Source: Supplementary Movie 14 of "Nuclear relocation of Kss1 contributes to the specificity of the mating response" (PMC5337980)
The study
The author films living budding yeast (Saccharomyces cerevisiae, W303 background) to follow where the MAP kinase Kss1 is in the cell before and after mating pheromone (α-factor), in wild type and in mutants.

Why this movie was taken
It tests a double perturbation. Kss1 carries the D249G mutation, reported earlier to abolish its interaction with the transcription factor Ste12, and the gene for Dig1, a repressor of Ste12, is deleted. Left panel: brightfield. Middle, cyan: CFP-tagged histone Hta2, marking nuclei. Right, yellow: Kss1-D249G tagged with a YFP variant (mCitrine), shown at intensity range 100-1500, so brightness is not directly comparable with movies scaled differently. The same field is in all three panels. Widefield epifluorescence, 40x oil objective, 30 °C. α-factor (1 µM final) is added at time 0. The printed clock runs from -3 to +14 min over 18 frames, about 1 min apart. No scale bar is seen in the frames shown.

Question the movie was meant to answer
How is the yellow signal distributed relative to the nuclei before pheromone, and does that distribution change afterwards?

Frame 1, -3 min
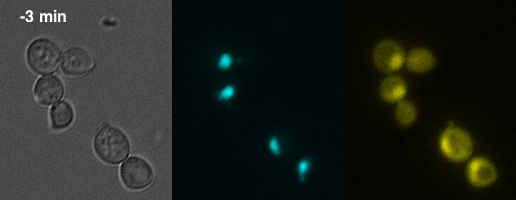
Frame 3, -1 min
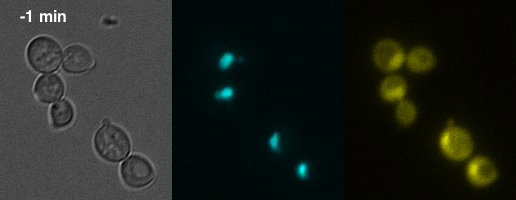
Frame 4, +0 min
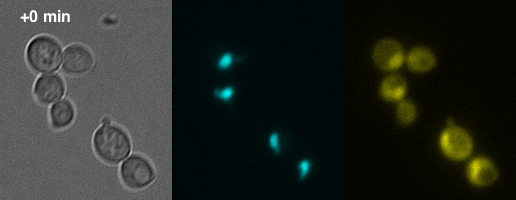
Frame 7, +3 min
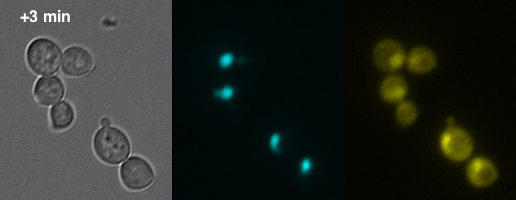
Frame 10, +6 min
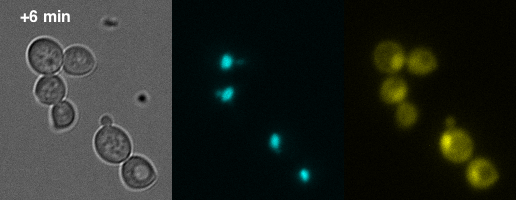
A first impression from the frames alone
Persistent Hta2 thread through the neck lengthens without nuclear division. Seen: a faint Hta2 spot or streak lies on the bud side throughout, and from about +11 to +14 min becomes a longer, thin, curved thread while the main nuclear mass stays in the mother. Established: in cells held in mid-mitosis, Hta2 threads can overlap ribosomal DNA and nuclear extensions bend round the vacuole (PMC9375157). Inference: rDNA or a narrow nuclear extension may enter the bud ahead of the bulk chromatin. Its long persistence in a cell not deliberately arrested is unusual.

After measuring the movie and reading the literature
Thin chromatin strand pokes into nucleus-free yeast bud
In one large-budded yeast cell a faint strand of tagged chromatin stays poked through the neck into a bud without a nucleus for the whole 17 minutes while the main nucleus stays undivided in the mother; its shape resembles chromatin tails already known from cells held before chromosome separation, but its identity and cause were not tested.

A budding yeast cell must thread its nucleus through the narrow neck to divide. In 1 of the 2 large-budded, undivided mothers in this movie, a faint strand of Hta2 chromatin runs from the nucleus through the neck into a bud that has no nucleus, in 18 of 18 frames. The tests that would identify it, z-stacks and rDNA, envelope and spindle markers, cannot be run on these files.

What is seen. The strand crosses the neck and is directional: 27.7 grey levels toward the bud against 3-8 in other directions away from its flanks. It holds about 5-10% of the nuclear signal in 17 of 18 frames. No second nucleus forms. It precedes α-factor, so pheromone did not start it. At +8 min bulk chromatin enters the neck and is back a minute later, once.

What counts against the title. The lengthening is small, about 5 px, and not monotonic: the tip lies at x=74-79 up to +10 and 79-84 from +11. Focus explains tip position as well as time does and was still improving slightly over the last four frames. Strand signal does not significantly rise. Lengthening is therefore likely but not secure. The second mother's spur is intermittent and often no brighter than its control.

Other movies. The strand repeats in 0 of 5. In Movies 4 and 12, 3 of 3 cells followed with a bud-directed extension became two nuclei within about 4-7 min. Movies 10 and 1 show streaks between nuclei already separated. Few comparable cells were present, so frequency and genotype effects are untested.

Explanation, inferred. The best fit is a chromatin tail from a pre-anaphase nucleus. In Cdc20-depleted cells chromatin moves through the neck, pauses up to 20 min and forms narrow tails and ribbons (PMC5365125), attributed there to opposed microtubule pulling. Those tails are mainly in the mother, the reverse of this cell. The reader's rDNA reading is possible, but the nucleolus normally lags while other chromatin leads. The alternative in the same sentence, a narrow nuclear extension, fits better. "Unusual persistence" is not established: 17 min without division does not show arrest.

The source paper uses Hta2 to locate nuclei; Fig 3d plots only the Kss1 ratio, and the text, Figs 1-3 and the supplement do not report the strand. What is left as new is a single example in a cell not deliberately arrested: a new case of a known kind, with low interest.

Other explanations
(1) rDNA/nucleolar extension entering first, about 17%. For: Hta2 threads can be rDNA (PMC9375157, PMC12090705); rDNA segments can move budward at the metaphase-anaphase transition (PMC5558912). Against: in normal anaphase entry and in Cdc20-depleted cells the nucleolus lags in the mother. No rDNA marker, so untested. (2) Slow or just-starting anaphase, or misaligned spindle, about 15%. For: axis, late extension, movie ends at +14. Against: 3 of 3 comparison cells in Movies 4 and 12 formed two nuclei within about 4-7 min, but they are other genotypes; here the bud share is about 8% at +14. (3) Damage- or light-induced delay with dynein-driven protrusion, as with KP1019 (PMC4572706), about 5%; no damage evidence, may overlap with the best explanation. (4) Halo, out-of-focus edge, debris or channel artefact, about 3%: against are the azimuth control, thin curved shape and persistence. No z-stack exists to exclude it fully. (5) Pheromone: the strand is already there at -3 min, so pheromone did not start it; an effect on lengthening is untestable without an untreated movie. Genotype: untestable with one cell.

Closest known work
Nearest: PMC5365125 (opened): Cdc20-depleted cells; histone-marked chromatin moves through the neck, pauses up to 20 min, forms narrow tails/ribbons; in normal anaphase entry a limited amount of chromatin emerges in the bud first. Same: thin neck-crossing chromatin with an undivided nucleus. Left as new: one example in a cell not deliberately arrested, tail in the bud and mass in the mother, for at least 17 min. Its reference list includes Thrower 2003, nuclear oscillations and nuclear filament formation with a dicentric chromosome (title only, not opened). PMC4572706 (opened): histone-marked nuclear protrusion across the neck and Dyn1-dependent bowtie nuclei after KP1019; differs by drug. PMC9375157 (opened): Hta2/rDNA loops and finger-like extensions in nocodazole; no neck crossing in passages read. PMC12090705 (opened): rDNA chromatin protrusions after Nem1 loss, lagging threads in late anaphase. PMC5558912 (opened): rDNA on the bud side at metaphase-anaphase. PMC10298490 (opened): review; nucleus traverses the neck in cdc20/cdc16 with rDNA left in the mother.

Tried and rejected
Halo or noise: rejected by the azimuth control. Stage drift: up to 1.5 px in y and 0.8 px in x, too small to make the strand, though not negligible beside a 5 px lengthening in x. Bleaching: nuclear total steady within about 10%. Saturation: nuclear core reaches 255 in many frames, making strand fractions upper estimates. Focus as the cause of late lengthening: NOT rejected (rho 0.73; still rising at +11..+14). My earlier statement that focus was flat at the end was too strong. Kss1-YFP as a nucleoplasm marker in the strand: tail/bud ratio 1.48-1.79, but perpendicular YFP profiles follow bud thickness; no conclusion. Cell-size segmentation failed because touching cells merged. Literature link of Dig1 or Kss1 to such strands: none found in one search.

